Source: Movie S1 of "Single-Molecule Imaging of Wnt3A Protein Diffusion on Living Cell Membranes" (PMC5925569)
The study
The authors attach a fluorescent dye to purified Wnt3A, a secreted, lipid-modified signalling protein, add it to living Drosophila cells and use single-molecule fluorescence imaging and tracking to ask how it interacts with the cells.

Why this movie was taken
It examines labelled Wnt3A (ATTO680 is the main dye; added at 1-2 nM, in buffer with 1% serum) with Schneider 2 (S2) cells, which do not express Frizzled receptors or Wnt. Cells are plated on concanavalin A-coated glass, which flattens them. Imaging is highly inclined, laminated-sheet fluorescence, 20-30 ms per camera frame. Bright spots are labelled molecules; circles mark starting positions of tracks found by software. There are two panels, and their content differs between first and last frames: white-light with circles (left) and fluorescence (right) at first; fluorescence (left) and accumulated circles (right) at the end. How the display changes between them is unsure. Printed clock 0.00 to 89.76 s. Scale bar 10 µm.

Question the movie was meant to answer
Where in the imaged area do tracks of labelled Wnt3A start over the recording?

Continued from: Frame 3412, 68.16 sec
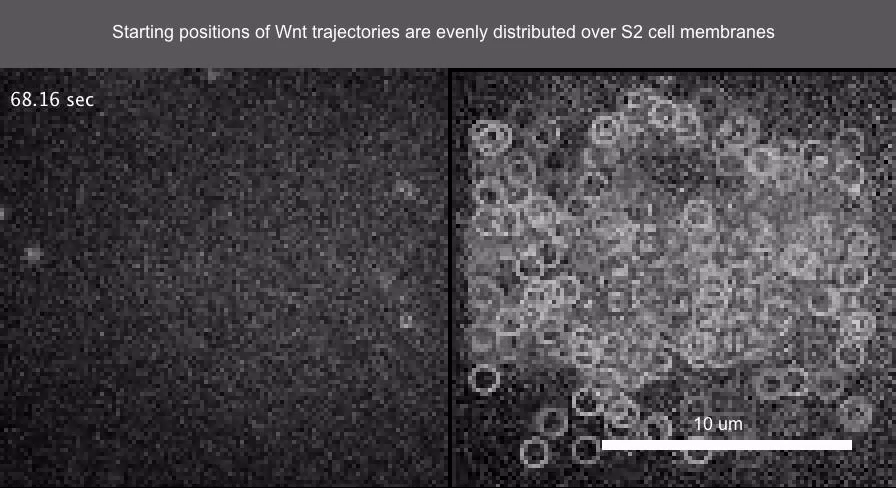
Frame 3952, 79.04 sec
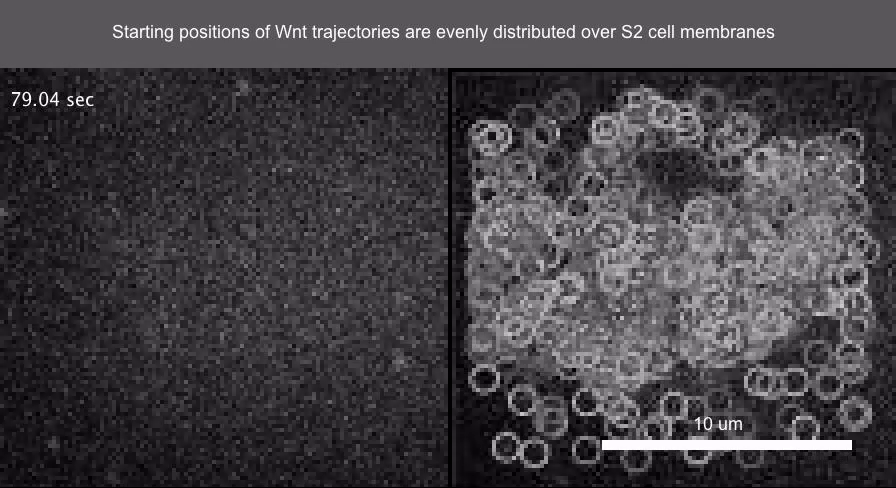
Wnt3A is still caught and lost by chance on these Frizzled-free cells. About seven molecules are held at 70.08 s, little more than one clear spot at 73.60 s, then a group of three or four within about 2.5 µm at 75.36 s that is gone by 77.28 s, when about eight others are scattered elsewhere. At 79.04 s only a few dim ones remain, so capture and loss still balance. The fixed spot near one side edge that was circled earlier is gone after 70.40 s, while the one close to the margin is visible again in place, as a blinking particle or a reused site would be.

New starts crowd the central band and add several along the sparse lower edge, one with a dim molecule still at it. The contrast between them is now systematic: moving molecules are about eight times denser on the lamella than beyond its margin. Weaker illumination cannot explain this, because parts of the lamella with the same dim haze are as densely visited as the rest. Glass beyond the cell is therefore the likelier reason, if the margin has not moved since time zero. The upper-middle gap also remains, so binding is widespread but not even over the whole field.

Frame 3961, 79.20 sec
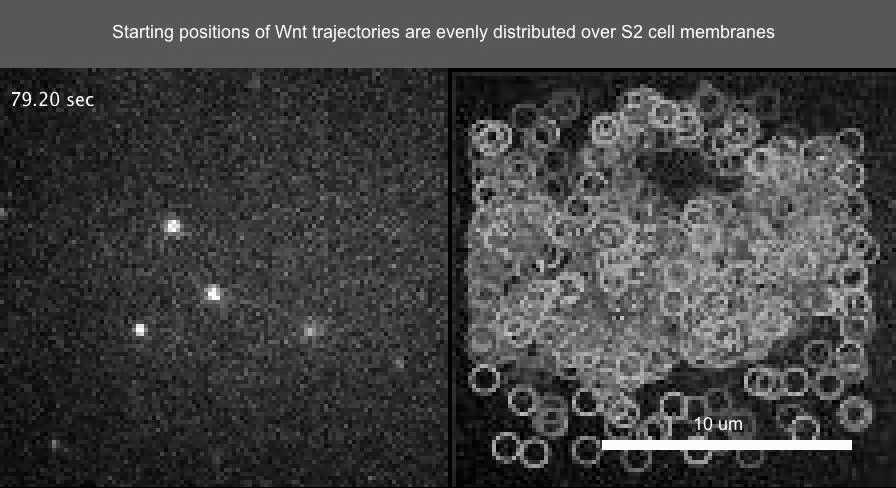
Wnt3A has just been caught at several separate places within the densely visited band on these Frizzled-free cells. Where no clear spot lay 0.16 s earlier, three bright molecules and one dimmer one now sit, each about 3–4 µm from its nearest neighbour. That spacing makes one wandering or splitting particle unlikely. They are probably independent landings that coincide by chance at 1–2 nM, although dyes recovering from a dark state could contribute.

The most compact of them was probably nearly still and in focus during the exposure, whereas the dim, fuzzy one may have been moving or lying out of focus. One view cannot separate these or show how long any stays.

Three faint spots, two toward the sides and one near a lower corner, keep their places, so restrained binding, sticking to glass or contaminants persist through the burst. Any new starts are hard to resolve among the overlapping circles, and the upper-middle gap and sparse lower edge remain, so the case for evenness is essentially unchanged.

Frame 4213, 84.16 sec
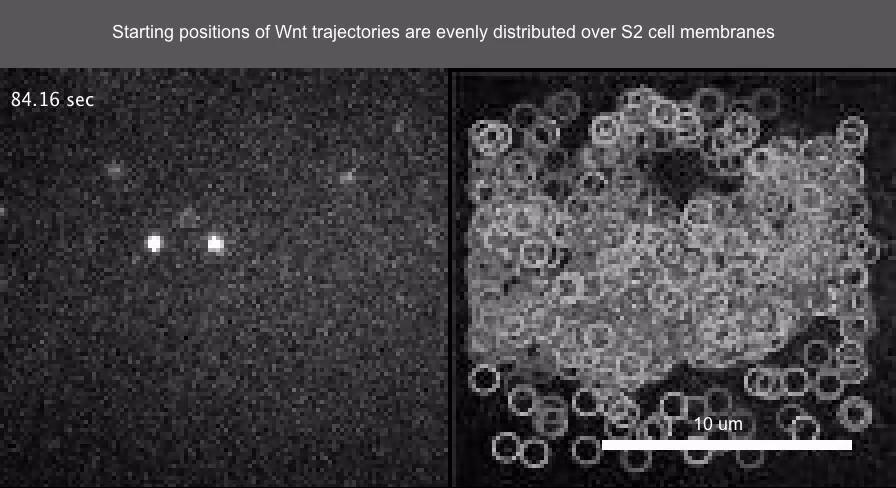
Wnt3A keeps being caught and lost within a fraction of a second, with most binding still on the well-visited band. None of the last burst stays in place: at 79.36 s a bright streak about 0.8 µm from the dimmest of the four may be that molecule moving, and at 79.52 s no bright spot is left. The bright molecule held at 79.84 and 80.00 s, about 1.3 µm from one of them, is therefore more likely a new landing than a drifted survivor. At 81.76 s a bright molecule lies within 0.3 µm of an earlier position, empty at 80.96 s, so site reuse or chance are both possible.

At 82.56 s a streak about 1 µm long lies beside a compact spot that had been wandering in steps of up to about 0.6 µm. The streak is probably Wnt3A moving during a single exposure, very fast for a membrane-bound protein, though two overlapping molecules would look similar. Two bright molecules about 2.5 µm apart end the interval.

Two of the three faint persistent spots are no longer evident at 84.16 s, by release or bleaching. New starts thicken the band while the lower edge gains none that I can resolve and the upper-middle gap persists, so the density contrast strengthens rather than evening out.

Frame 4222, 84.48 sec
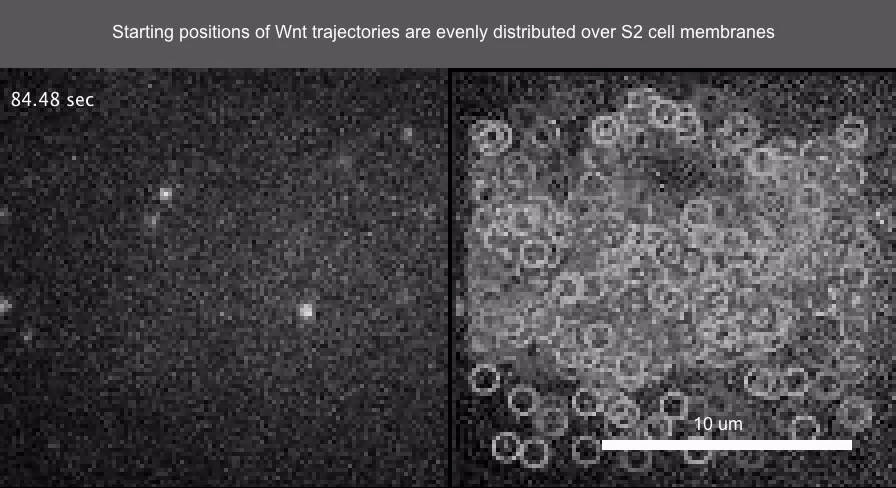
Wnt3A continues its rapid catch-and-loss on these Frizzled-free cells: neither bright molecule of 84.16 s is still in place 0.32 s later. One disappears from its site by 84.32 s, while its neighbour shifts only about 0.2 µm over the same step and is then lost too. At 84.48 s a dimmer spot lies about 1 µm from that second site and a brighter one about 2 µm away. Either could be the same Wnt3A after loose diffusion, or a separate molecule: a faint spot already nearby had drifted about 0.4 µm by 84.32 s and could have moved into one of these positions.

Another fairly bright molecule appears on the well-visited band, over 4 µm from either earlier one, so it is probably an independent landing; two dimmer spots also show near one side edge.

The greyer upper-middle gap reflects rescaled contrast, since the background rises outside the tracked area as well. Wnt3A has not suddenly filled it, and the spatial evidence is unchanged.

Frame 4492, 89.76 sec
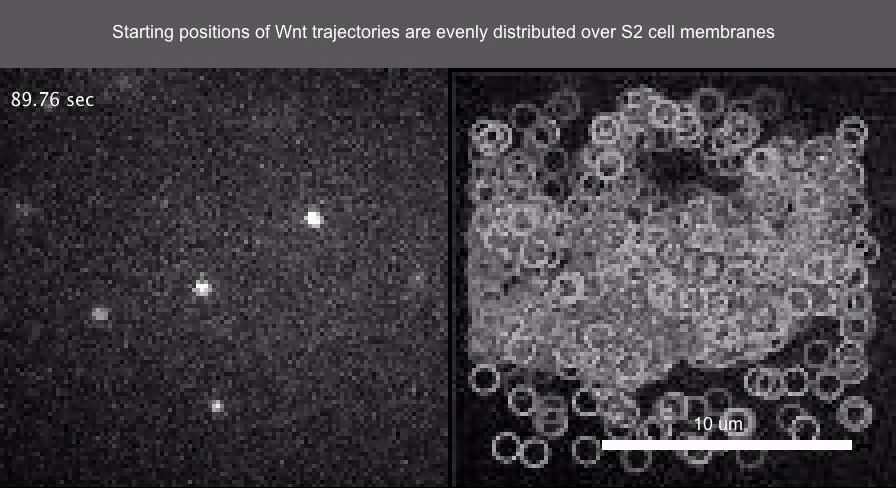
Wnt3A ends the recording as it began, caught briefly by Frizzled-free cells without building up: about eight molecules are held at 86.24 s, three at 88.96 s and five or six at the end. One bright molecule, apparently the same throughout, wanders for about 3.5 s in steps averaging about 0.4 µm per 0.16 s, first within about a micron and then some 2 µm away. Its pace hardly changes, so ordinary diffusion explains it without a hold slackening; it corresponds to roughly 0.3–0.4 µm²/s, similar to the slow, membrane-associated Wnt3 in zebrafish brain (PMC7725503). In contrast, two molecules below the dense band keep their places, one from 87.04 s to the end, anchored or more probably stuck to glass.

Darker contrast shows the final map better: a packed band with a sharp, oblique lower border, sparse starts beyond, and the upper-middle gap still open. The border follows the cell margin seen at time zero to within about a micron, so it is probably the cell's edge, although the outline is no longer shown. Inside it the circles overlap too heavily to judge, but the molecules themselves show no dominant hotspot on the flat lamella. Wnt3A therefore docks widely wherever flat membrane is in view, while strict evenness over the thick body is unproven.

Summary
Wnt3A carries a lipid and reaches S2 cells that lack Frizzled. It is caught briefly, moves or stays put, and is then lost by release or dye bleaching. At 0.00 s a handful of molecules are held on or beside a cell with a thick body and a thin lamella. Numbers then swing from one or two to about a dozen around a mean near five, exactly the scatter expected of chance arrivals at 1–2 nM, without accumulation. Most molecules on the lamella wander, suggesting loose, probably lipid- or glycan-mediated attachment. A few stay within about 0.05 µm, at 30.40–42.88 s with brief dark and half-bright periods, and at 46.88–55.52 s, as if anchored or stuck to glass. Track starts rise from one to roughly 35 by 6.24 s and perhaps 140 by 33.44 s, then become too crowded to count. The early strip of starts fills into a broad band by 68.16 s. At 89.76 s this band ends at an oblique lower border, with sparse starts beyond and a small upper-middle gap.

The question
Tracks start across the whole flat lamella, without one dominant hotspot. The circles overlap too much to test evenness, but the molecules can be counted directly: about 500 fresh appearances over the lamella vary from patch to patch little more than chance allows, at about 6 per µm², against about 1 per µm² beyond the cell margin. The movie's title, that starts are even over the membranes, is therefore supported for the flat lamella. It is not shown for the thick body, where detections are fewer and the upper-middle gap lies, perhaps because that membrane leaves the light sheet. The reading assumes that the panels are aligned and the cell margin of 0.00 s did not move.

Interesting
First, the dense band stops at the cell. Moving molecules stay equally dense up to about 0.5 µm past the white-light margin and fall about tenfold within 2 µm. Equally dim parts of the lamella are densely visited, so weak illumination is not the cause. Beyond the margin about half of the detections are immobile, against about one in seven in the band, which suits glass sticking. In the paper's companion movie, heat-inactivated Wnt3A gives few spots, mostly fixed. Wnt3A's mobile capture therefore probably needs membrane and folded protein. Confidence is moderate to high; a membrane dye imaged alongside Wnt3A would test it.

Second, fresh landings do not run down, in the centre of the lit area or elsewhere, over 90 s of imaging that should bleach dyes. Wnt3A is probably resupplied from the fluid directly onto the membrane, not by sideways diffusion from unlit membrane. Confidence is moderate, since blinking can mimic a landing; dark intervals or washing out free Wnt3A would separate these.

Third, firmly held and roaming Wnt3A coexist. The site held from 30.40 s darkens at 34.56 s and is bright again in the same place at 34.88 s, which favours dye blinking in one fixed particle over a new arrival. Coexistence is secure, the nature of the anchor is not; heparan sulfate removal, lipid-free Wnt3A and two-colour labelling would help.

